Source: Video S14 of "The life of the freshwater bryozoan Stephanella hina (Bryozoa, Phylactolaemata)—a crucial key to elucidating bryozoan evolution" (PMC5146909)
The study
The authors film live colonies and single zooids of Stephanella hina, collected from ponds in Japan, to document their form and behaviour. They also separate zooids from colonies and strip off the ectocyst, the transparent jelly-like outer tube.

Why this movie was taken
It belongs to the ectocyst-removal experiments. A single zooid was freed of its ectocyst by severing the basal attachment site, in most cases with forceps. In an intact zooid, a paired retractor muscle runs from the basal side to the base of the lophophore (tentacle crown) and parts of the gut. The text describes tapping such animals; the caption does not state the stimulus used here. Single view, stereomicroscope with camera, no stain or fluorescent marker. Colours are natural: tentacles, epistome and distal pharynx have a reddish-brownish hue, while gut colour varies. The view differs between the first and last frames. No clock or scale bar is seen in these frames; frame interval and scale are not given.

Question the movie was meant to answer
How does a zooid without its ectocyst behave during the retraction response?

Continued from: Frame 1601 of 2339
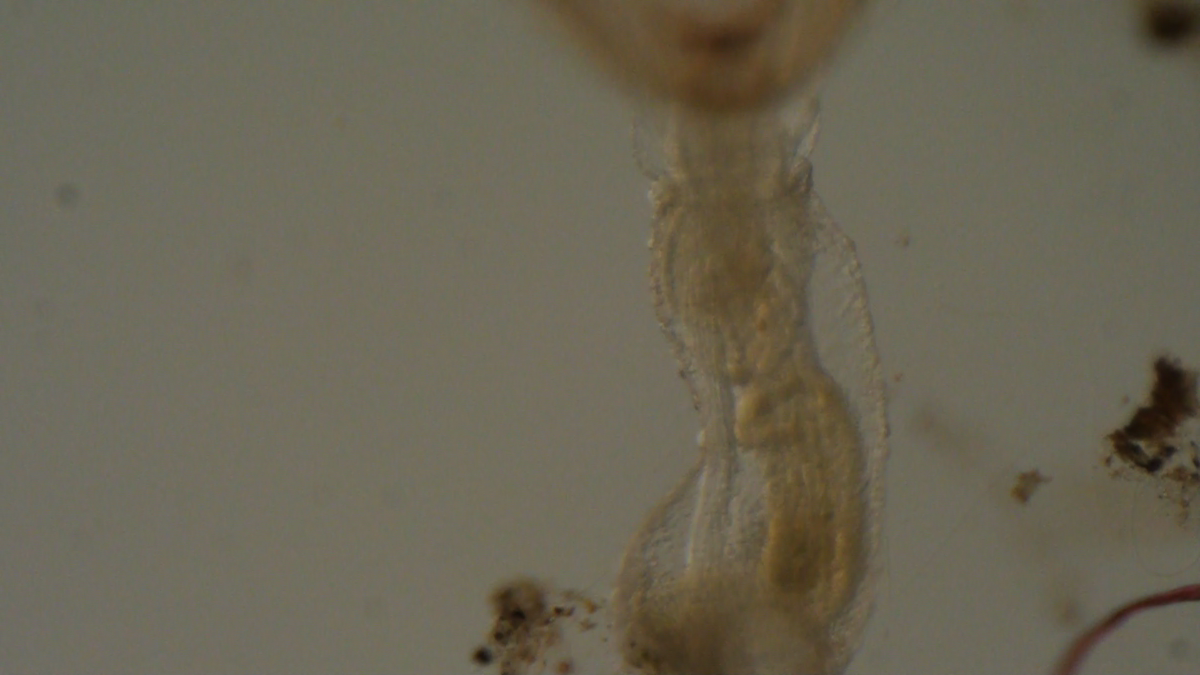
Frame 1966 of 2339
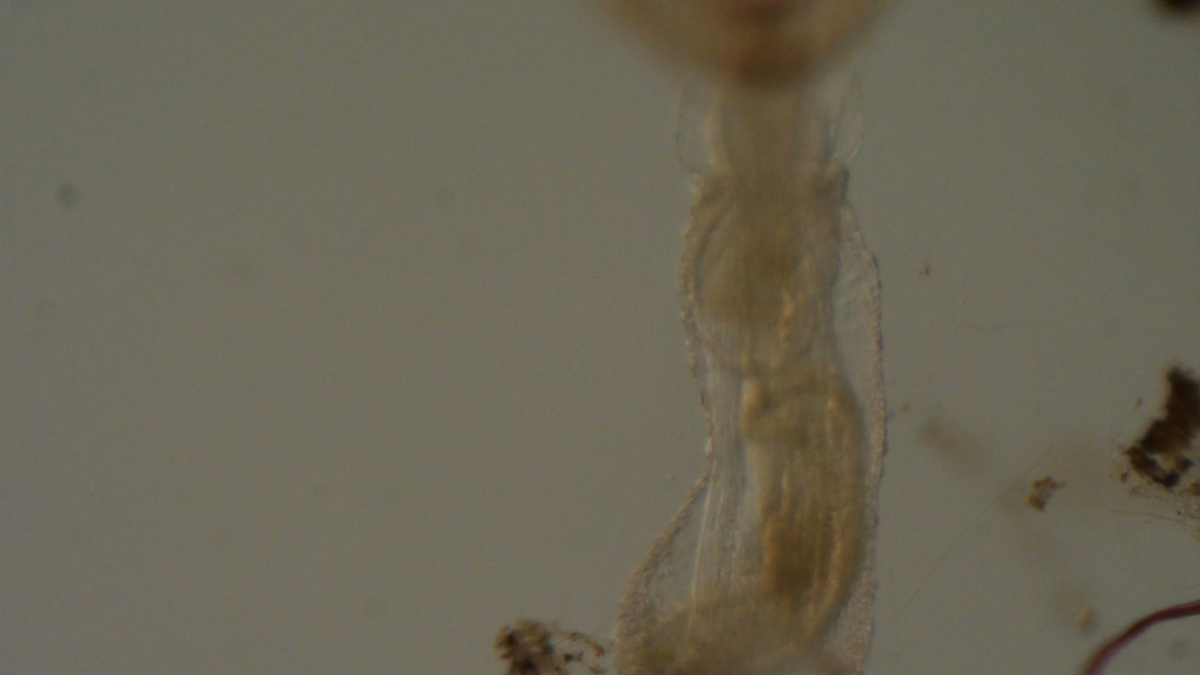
The central zooid is still re-everting, but more slowly: most of the remaining change is straightening and a little more neck emerging. At similar magnification, the lophophore base has moved only slightly farther from the dark lower gut, while the stretch above the collar has lengthened by roughly a fifth. The upper trunk has swung into line over the lower gut, so part of the gain is loss of the bend rather than true lengthening.

The thin membrane flanking the neck was wrinkled and pointed, and now bows out in smooth curves. That suggests coelomic fluid is filling it, consistent with body-wall muscle rebuilding pressure, though a turn of the neck could look similar. The pale basal strands stay straight and can be followed farther up the trunk, as expected of a lengthened retractor under low tension, but their attachments are still untraced.

The lower gut shows clearer lengthwise ridges, perhaps from stretching or rotation. The trunk holds its form late in the interval, with no clear travelling gut wave.

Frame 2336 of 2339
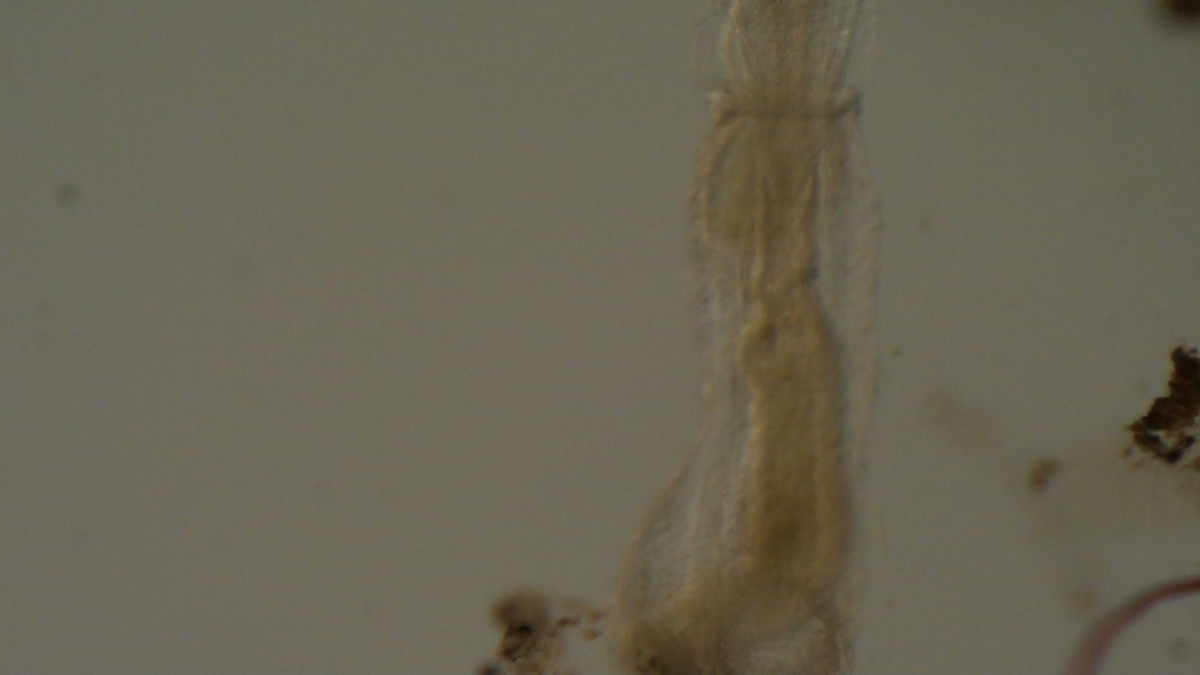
The central zooid is still slowly re-everting as the movie ends. The neck lengthens by more than half by about frame 2065, before the lophophore base rises out of view, and the collar ends roughly a tenth farther from the basal debris. The collar has changed from a wrinkled edge to a taut, straight ring, and the trunk has lost most of its remaining bend. Body-wall muscle raising coelomic pressure against a relaxed retractor would explain this, with straightening adding to the length.

The gut is drawn out into a smoother, slimmer tube below a waist, but it is also working. Around frames 2050-2105 its dark contents move toward the basal end as the tube above them narrows; they are then carried up with the extending body, and shift basally again over the last 50 frames or so. Repeated gut-wall contraction is the likely cause, though later refocusing makes the last shift less certain.

Without its ectocyst, then, this zooid retracted fast by collapsing, kept its crown outside, and recovered slowly. Allowing for magnification, the trunk is near its resting length, yet the knob at the top of the lower gut lies about twice as far below the collar as at rest, so the polypide is probably still only partly everted.

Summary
A *Stephanella hina* polypide is pulled back by a paired retractor muscle and pushed out again by coelomic fluid; its body wall carries a grid of longitudinal and circular muscle (PMC7654017). The central zooid stayed everted through frame 136, with slight to-and-fro gut movement and leaning. A tool reached its crown by frame 146 and displaced it passively, then shoved the neighbour aside and jolted the preparation. Between frames 157 and 161 the lophophore base came to about half its former distance from the basal end. The basal end was lifted toward the crown, the gut folded, the covering bulged and the tentacles fanned outside. Further contact around frames 186-196 caused no clear second retraction.

The body was still collapsed at frame 436, after the preparation was shifted and the view enlarged about 1.7-fold, while individual tentacles bent and looped. It had lengthened by roughly a tenth by frame 816, was straighter and more upright by 1186, and much longer and slimmer by 1601. Extension continued, slowly and then faster, to frame 2336, when the collar was taut. Easing retractor tension and rebuilt coelomic pressure probably drove this, aided by straightening. At the end the trunk was near its resting length, but the polypide was probably still only partly everted. The gut contents meanwhile shifted basally in separate bouts.

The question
Largely answered for this animal. This zooid, reported as freed of its ectocyst, still shortened within four frames, but its crown stayed outside. The body crumpled and the gut folded instead of the lophophore entering the trunk (frames 157-176, persisting at 201 and 436). Slow re-extension followed (816-2336). In the companion film of an intact zooid (Video S4), lighter touches gave no withdrawal, while a strong push left the crown bundled and drawn deep into the tube within about seven frames. The retractor therefore does not need the ectocyst to shorten the polypide, but hiding the crown probably does need its support or a firm basal anchor. The lifted basal end points to weak anchorage, and Video S15, where a zooid had attached to newly secreted ectocyst, is described by its authors as showing more progressed retraction.

The movies cannot fully separate ectocyst loss from altered anchorage or handling damage, because the intact zooid is a different animal with a different push. The neighbour's ectocyst state is unknown, and it did not withdraw even when pushed aside. No tool appears in the sampled frames between 251 and 436, but moving the preparation could itself have been a stimulus. The crown's final state is out of view.

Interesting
1. Single tentacles bent or looped while the retracted crown stayed open (frames 231-436). Tentacles may be controlled separately from the retractor; each has its own muscle bands (PMC7654017). Moderate confidence: water flow and snagging remain possible. High-speed filming with tracer particles, before and after muscle relaxants, would test this.

2. The dark gut contents moved basally in bouts (about frames 1515-1550, 2050-2105 and from 2280), each time against the direction of re-extension. Gut-wall contraction may continue while the body recovers. Moderate confidence for the first two, which occurred at steady focus; low for the third, after refocusing, and unfolding of the gut may contribute. Feeding coloured particles and filming the gut at fixed focus would test it.

3. The trunk slimmed as it lengthened, and the neck membrane filled out (frames 1186-1966), suggesting that body-wall muscle alone can rebuild coelomic pressure without the outer tube. Moderate confidence, since rotation and straightening contribute. Volume imaging, pressure measurement and a small puncture of the body wall would test it.

